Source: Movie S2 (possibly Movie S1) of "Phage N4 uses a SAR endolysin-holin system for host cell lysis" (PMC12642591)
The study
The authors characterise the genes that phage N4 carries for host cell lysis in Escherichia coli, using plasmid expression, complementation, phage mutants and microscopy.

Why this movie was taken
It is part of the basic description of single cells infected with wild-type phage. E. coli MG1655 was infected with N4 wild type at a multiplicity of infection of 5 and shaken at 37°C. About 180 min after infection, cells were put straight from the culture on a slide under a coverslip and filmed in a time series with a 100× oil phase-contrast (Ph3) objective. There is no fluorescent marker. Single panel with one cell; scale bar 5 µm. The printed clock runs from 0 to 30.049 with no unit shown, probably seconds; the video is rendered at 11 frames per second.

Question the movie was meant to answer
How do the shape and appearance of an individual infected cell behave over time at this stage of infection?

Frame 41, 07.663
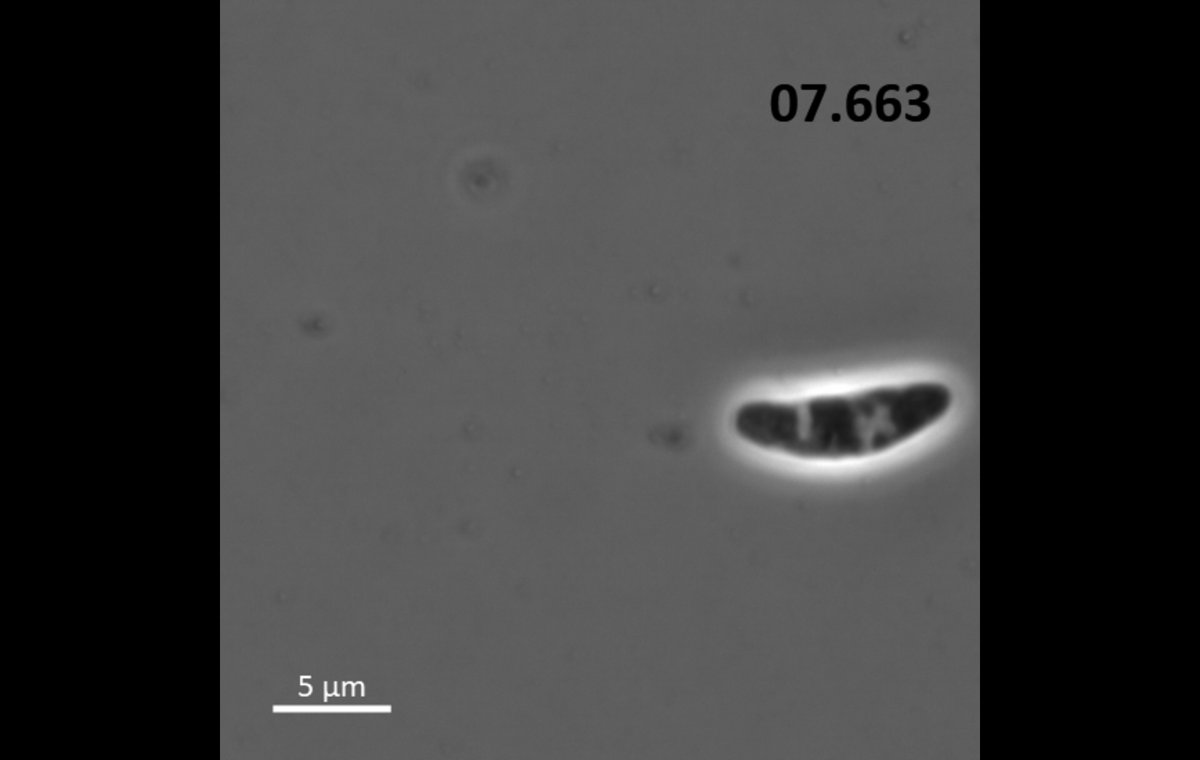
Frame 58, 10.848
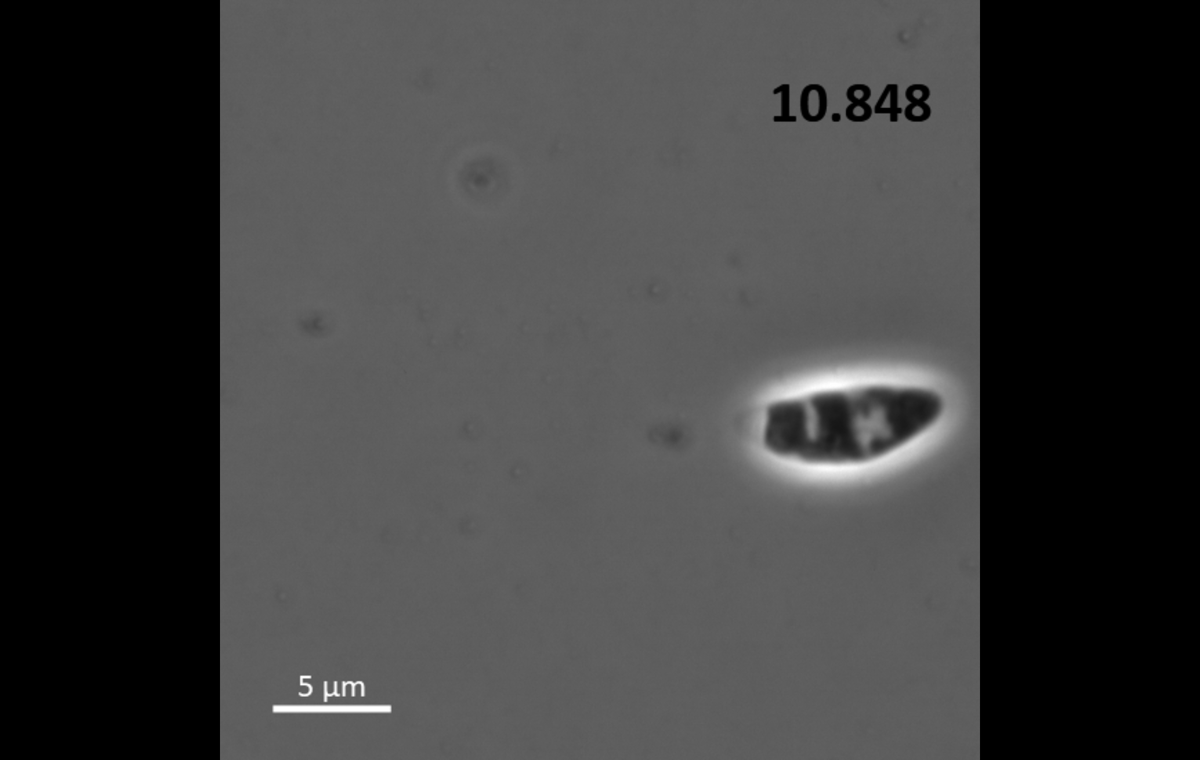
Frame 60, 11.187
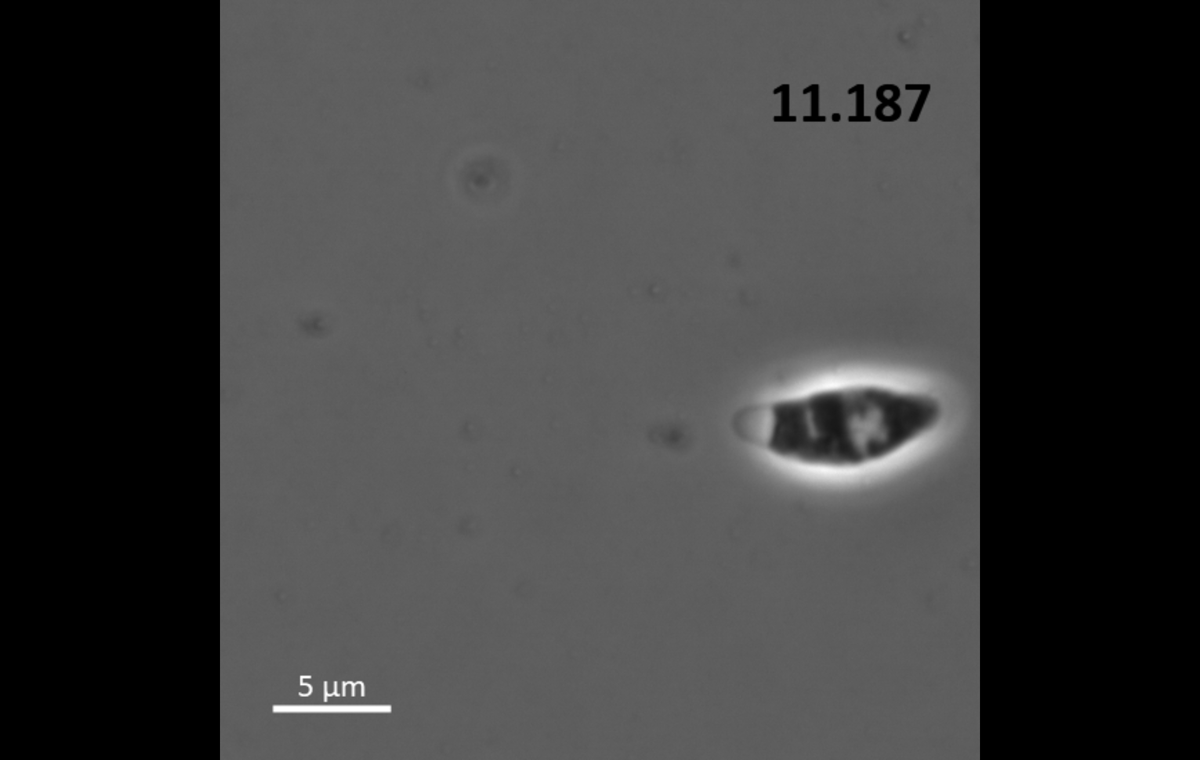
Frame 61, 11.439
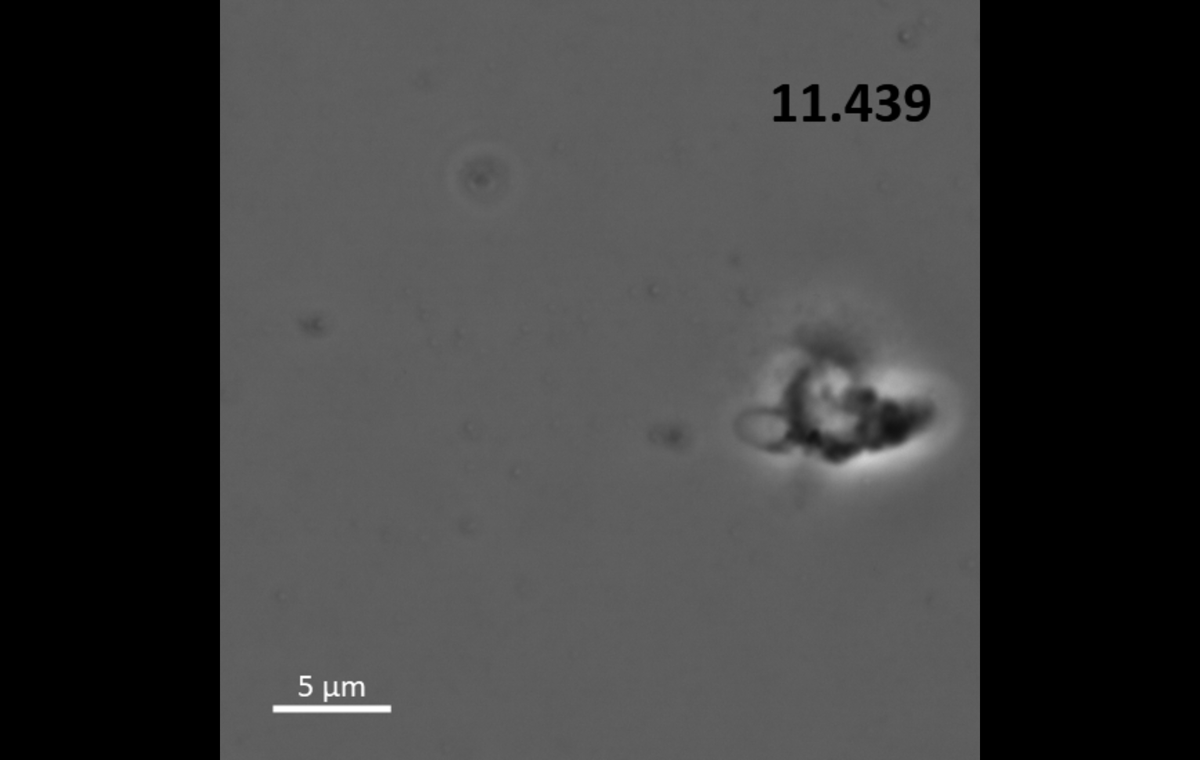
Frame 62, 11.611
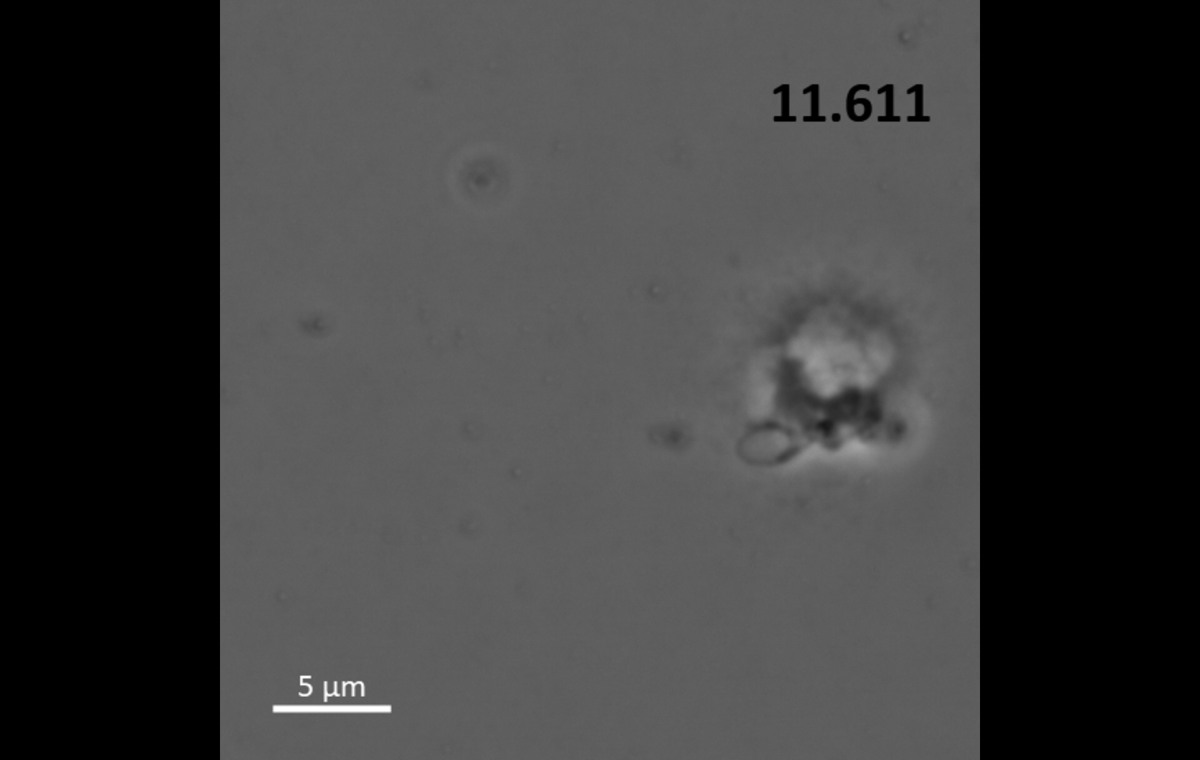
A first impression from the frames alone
The dense cell body withdraws inside an envelope whose pole stays in place, so a near-empty compartment forms before lysis. Seen: the dense body recedes from this pole by well over 1 µm. The cap outline is faint at frame 58 and clear at frame 60, and its tip lies within about 0.1-0.2 µm of where the pole stood at frame 1. Inference: what first looks like whole-cell shortening may have been separation of the protoplast from a stationary outer envelope from the start, with the empty cap hidden in the phase halo until about frame 58. The outer layer would then still hold the original polar form while inner membrane-wall-outer membrane attachment fails on one side. My summary of the companion movie reports a vacated pole in a second cell too, which makes this a candidate regular step of N4 lysis. The background does not mention it.

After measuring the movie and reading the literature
Dying infected cell pulls out of one pole
In both of the two E. coli cells filmed bursting after infection by phage N4, the dense cell body first drew back 1 µm or more from one end, and just before the burst a thin, nearly empty cap could be seen close to where that end had been.

What could not be tested comes first. Nothing here labels the outer membrane, wall or inner membrane, no lysis mutant was filmed, and only two cells lyse. Layer identity and cause are therefore inference.

What is seen is clear. In the main movie the dense body of an N4-infected cell leaves one pole: 0.07 µm by frame 41, 0.81 by frame 55, 1.62 by frame 60, just before the burst. Debris is steady. The other pole follows late, by 1.03 µm at frame 60, with no cap. In frames 58-60 a thin outline stands well above background, its tip 0.03-0.20 µm from the original pole, its shape matching the frame-1 pole. After the burst it becomes a vesicle. Frames 55-57 show it weakly, up to 0.37 µm inward.

The second movie's one lysing cell does the same: retraction of 1.15 µm by frame 95, with the outline 0.00-0.21 µm from the old edge. Its one non-lysing neighbour does not change. The count is 2 of 2 lysing cells. In both, contents are seen leaving from the side; in the main cell this is first seen one frame after the intact cell, so the exact rupture point is not resolved.

The likely reading is a protoplast rounding up as its wall fails, leaving outer membrane behind. The body widens and its rough volume rises in the main cell, although projected area falls about 5% in both cells, and volume was not measured in the second.

The first reader's stronger idea, that the envelope stood still from the start behind the halo, is not established. An injected outline of frame-60 strength is lost against the body edge in frames 40-48, but would have shown in frames 50-57, where the real signal at that position is absent. The tip also moves out 0.34 µm between frames 57 and 60. The layer may have been fainter, drawn partly inward and recoiled, or absent early. I put 0.5 on its being near the old pole throughout.

The source paper states that cells contracted from the poles and its Figure 1A shows this cell with the cap, undescribed. The nearest paper opened reports inner and outer membrane separation before lysis in some T4- or T7-infected cells; P1 cells shorten and widen before lysis. What remains is the one-sided, micrometre-scale cap close to the old pole, with side release, in two N4-infected cells: a new case of a known kind.

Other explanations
1. The layer first follows the body part way, then springs or inflates back. For: tip goes from 0.37 µm (frame 57) to 0.03 (frame 60), contrast rises, no full-strength line at the old pole in frames 50-57. Against: at frame 58 the tip is already 0.11 µm from the old pole with the body 1.35 µm away, and in the second cell the line is first found at 0.00 µm. Not excluded; about 0.35, as partial recoil more likely than a new bleb.
2. Osmotic plasmolysis on the slide. For: a polar gap looks like it; projected area falls about 5% in both cells. Against: body widens, estimated volume rises, neighbour unchanged for 30 s. About 0.08.
3. Halo, focus or drift artefact. For: halo changes alone give values up to 6.2 at a pole with no cap. Against: frames 58-60 exceed this, debris is steady, the cap outlives the halo as a vesicle. Under 0.03 for the cap itself; larger for frames 55-57.
4. Pre-existing empty compartment. Against: dark body filled the pole at frame 1 and left continuously. Under 0.03.

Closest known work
Nearest: PMC8289217 (opened). T4- or T7-infected E. coli MG1655 with membrane dye: 'in some instances we could see clear separation of the IM and OM in cells prior to lysis', then vesicles. Left as new here: phage N4, one pole, a micrometre-scale gap with its time course, cap close to the old pole, contents leaving from the side. I read passages, and did not view that figure or movie, so its separation may also be polar.
PMC9025707 (opened): P1 SAR endolysin-pinholin lysis, cells shorten and widen in 68/70 events; no cap in passages read; one-sided shortening is described for the lydC lydD mutant.
PMC10865782 (opened): lambda; plasmolysis-bay-like spots in 33 of 46 raft-forming cells, polar rupture.
PMC8386018 (opened): tip plasmolysis in uninfected envelope mutants.
PMC9239132 (opened): Mu SAR endolysin, spherical forms.
PMC12642591 (source, opened): contraction stated, cap pictured only.

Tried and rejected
Dark-region segmentation split the cell at pale bands; first drift script failed, rerun in a check. The ridge tracker in frames 45-54 followed a line 0.5-0.9 µm outside the old pole that moved with the body, probably the halo border, then jumped to the cap at frame 55. Halo-baseline subtraction peaked at or near the inner search limit in frames 49-59 and at halo changes at the cap-free pole, so it cannot place the cap early. In the second movie line depth is 0.0 in frames 81-85, as a clipped white halo would give, so 'not seen before frame 87' is uninformative. Second movie: projected area falls from 18.05 to 17.05 µm2 and mean minor axis rises from 2.43 to 2.67 µm; frame 90 segmentation failed; its volume was not measured.

